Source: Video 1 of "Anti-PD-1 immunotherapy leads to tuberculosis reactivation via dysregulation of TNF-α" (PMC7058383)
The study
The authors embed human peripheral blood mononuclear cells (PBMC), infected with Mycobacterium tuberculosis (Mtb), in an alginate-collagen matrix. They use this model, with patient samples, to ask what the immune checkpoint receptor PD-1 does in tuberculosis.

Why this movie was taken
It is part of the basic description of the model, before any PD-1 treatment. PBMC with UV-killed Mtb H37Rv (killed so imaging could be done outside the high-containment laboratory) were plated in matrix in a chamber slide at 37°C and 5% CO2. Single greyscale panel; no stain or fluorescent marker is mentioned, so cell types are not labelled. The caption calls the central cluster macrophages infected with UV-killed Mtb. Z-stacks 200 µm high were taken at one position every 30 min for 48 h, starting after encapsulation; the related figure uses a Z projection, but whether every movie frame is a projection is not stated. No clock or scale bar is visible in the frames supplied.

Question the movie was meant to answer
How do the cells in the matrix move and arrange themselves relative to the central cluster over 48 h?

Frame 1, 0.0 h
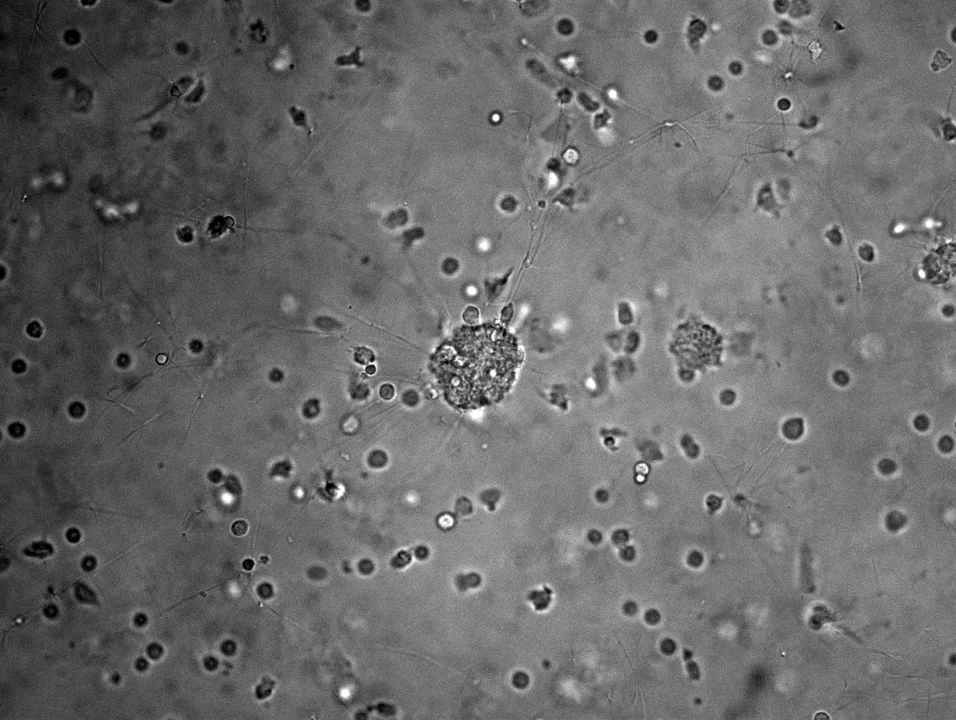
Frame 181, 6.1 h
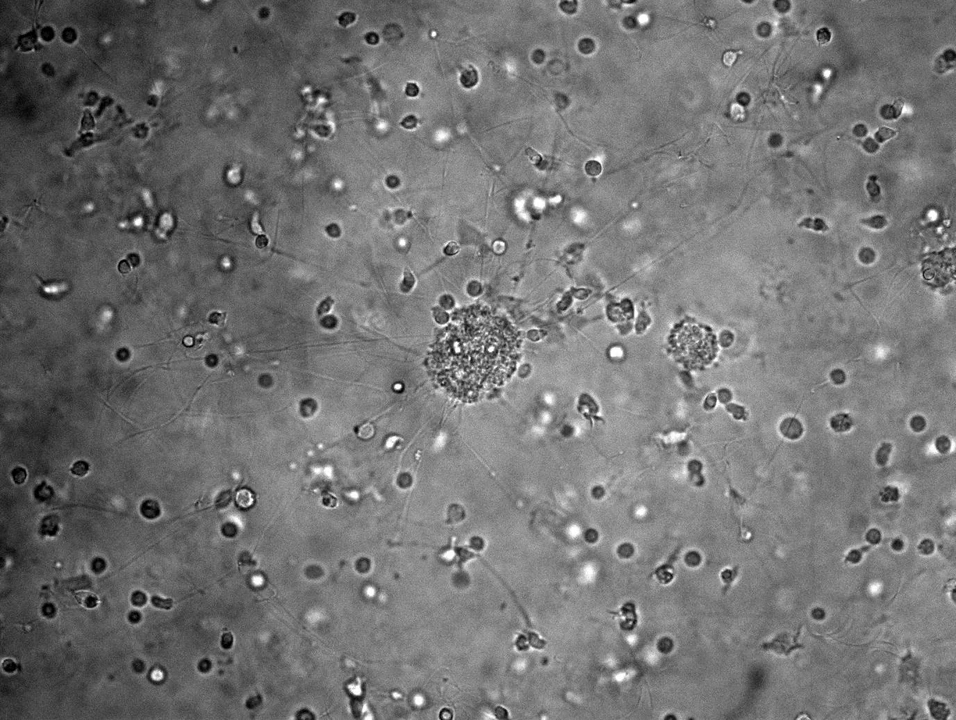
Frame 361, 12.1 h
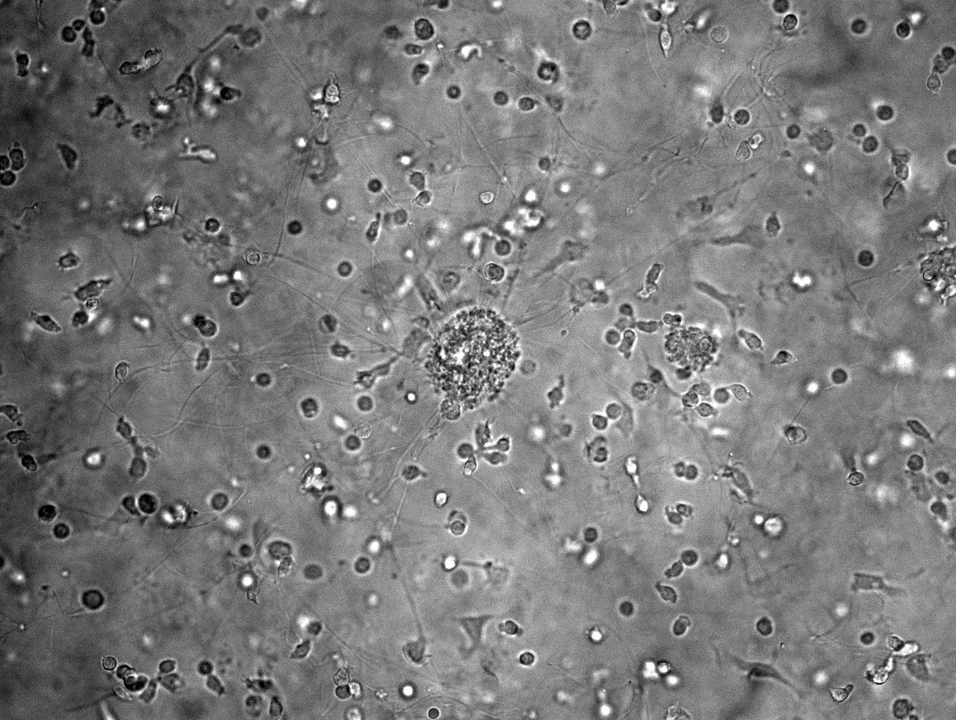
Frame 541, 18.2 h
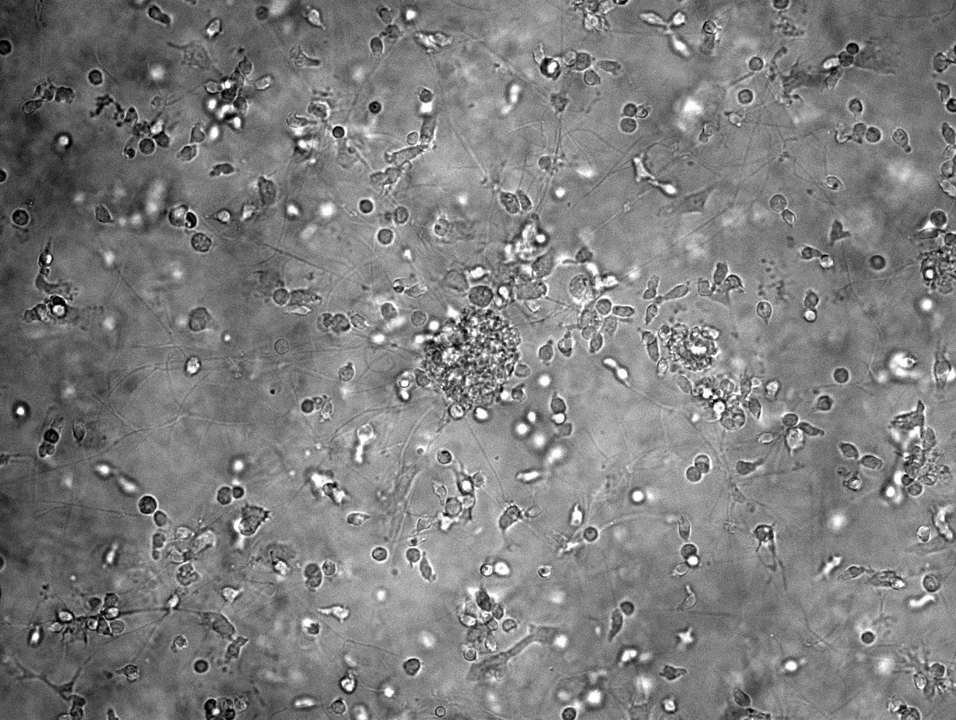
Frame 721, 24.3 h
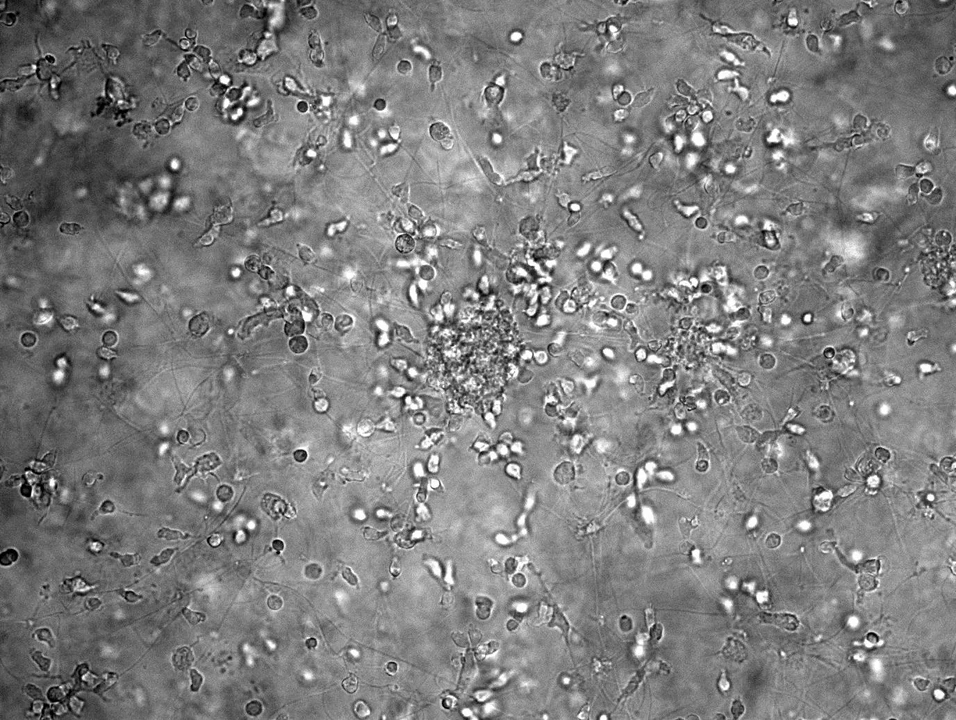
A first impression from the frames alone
A second particle clump is contacted and scattered, and a leukocyte rosette forms beside it. Seen: a compact, faint speckled patch holds exactly the same site in the sampled frames from 0 to about 11 h. An irregular cell lies on it at 12-13.7 h. By about 18 h only separate dark specks remain around the site, and they are still visible at about 20-22 h. Rosettes of polarised cells form within a few cell diameters of it at 16-19 h. The notes describe one such sequence, at the upper-left site. This looks like an independent repeat, but earlier, and here the particles are dispersed rather than replaced by large granular cells. Inference: phagocyte contact with bacterial clumps or debris may start local recruitment, and handling can spread material instead of clearing it. The rosette's position beside the larger aggregate could also be coincidence.

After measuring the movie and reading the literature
The particle clump sharpens but is not scattered
A faint patch of specks that seemed to be broken up when immune cells reached it mostly kept its arrangement and came into sharper view, and cells did not consistently gather beside it more than at comparable spots.

The first reader saw a faint clump of particles beside the smaller aggregate, a cell lying on it, scattered specks afterwards and a rosette of leukocytes close by, and asked whether handling by a phagocyte spreads bacterial material and starts recruitment. Three tests that would settle this cannot be run: there are no z-stacks, no label for bacteria and no control movie.

The patch is real, and cells do come to it in the image plane. The movie contains 96 distinct images at 30 min steps. A faint speckled object lies about 103 px from the small aggregate from the start. Cells overlie or adjoin it at about 10.6-12 h and 13.6-17 h, and a tight rosette lies beside it at f526 and f571.

The clump is not dispersed as described. Of 13 specks found before cells arrive, 11 are still within 3 px of their place at f541-646, where shifted controls give 6 or fewer in 95% of trials. Of 23 late specks, 13 can be traced back to before arrival, against 7 at the 95th percentile for scrambled specks. The spread of the speck field hardly changes. The first visit leaves the pattern the same, correlation 0.92-0.93. Fine detail increases before cells arrive and goes on increasing (0.57, 0.77, 0.88, 1.54). I infer that a mostly fixed group of specks came closer to focus.

Some results go against this. Ten of the 23 late specks have no early counterpart and two of 13 early specks are lost. They may have been too blurred to detect, or moved. Single late frames match the early pattern poorly, and quiet background sharpened much less than the patch. So the depth change is untested and small rearrangements remain possible.

Recruitment by the specks is not supported. Cell occupancy at the patch exceeded 16 of 18 distance-matched sites at 15.2-17.7 h and 14 of 18 at 21.2-23.7 h, but only 6 of 18 in between and 4 of 18 just before. Cell clusters also appear elsewhere in the same frames. One site cannot separate a weak attraction from coincidence with general gathering.

The passages read and Figure 2A do not mention this patch. The nearest paper opened follows macrophages taking up live Mtb aggregates; these unlabelled specks cannot be identified as bacteria. This should not be counted as a second example of clump contact followed by recruitment. What remains is a caution for this movie: a fixed object that becomes sharper can look as though it has been broken up.

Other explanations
1. Phagocyte scatters the clump (first reader). For: more separate dots after f541; 10 of 23 late specks untraced. Against: 11 of 13 early specks remain, no clear spreading, first visit without effect. About 3%. 
2. Partial handling: some specks moved, added or removed during f406-f511. For: 2 of 13 early specks lost, 10 of 23 late ones untraced, low single-frame matches. Against: appearance also changed before cells arrived, f1 vs f256 NCC 0.72. About 15%; not separable from focus with one plane per time. 
3. Dirt fixed in the optics. For: little lateral movement; a dark smudge at lower right also stays put. Against: the patch drifts 1-3 px and sharpens over hours. About 5%. 
4. Specks recruit the rosette. For: above 16 of 18 ring sites at 15.2-17.7 h and 14 of 18 at 21.2-23.7 h. Against: above only 6 of 18 in between, 5 and 4 of 18 during and after the first visit, and 70% of random sites at its first peak. About 15%; one site cannot settle it.

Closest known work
Nearest opened: PMC5319838 (passages): time-lapse of human macrophages taking up live Mtb aggregates, dying and being taken up by the next macrophage. Same: phagocytes meeting clumps. Differs: live bacteria and shown uptake; here unlabelled specks mostly stay put. 
PMC7058383 (source, opened): same movie; general gathering round the core, not this site. 
PMC5296599 (opened, passages): microsphere model, cell aggregates in infected but not uninfected spheres by day 14; no speck dispersal in the passages read. 
PMC5047892 (abstract only): mycobacterial clumps damaging macrophages. 
Left as new: nothing biological; only a caution about reading this movie.

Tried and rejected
Whole-patch template against every frame: falls late because cells overlie the site and the specks sharpen; unobstructed frames, sub-regions, medians and a speck count were used instead, but the low late values are reported. The nearby isolated speck did not beat the random floor, so it was not used as a fixed marker. Whole-aggregate tracking for drift failed late as the aggregates changed. Rosettes were not counted blind; occupancy at matched sites was used, and it counts any cell.

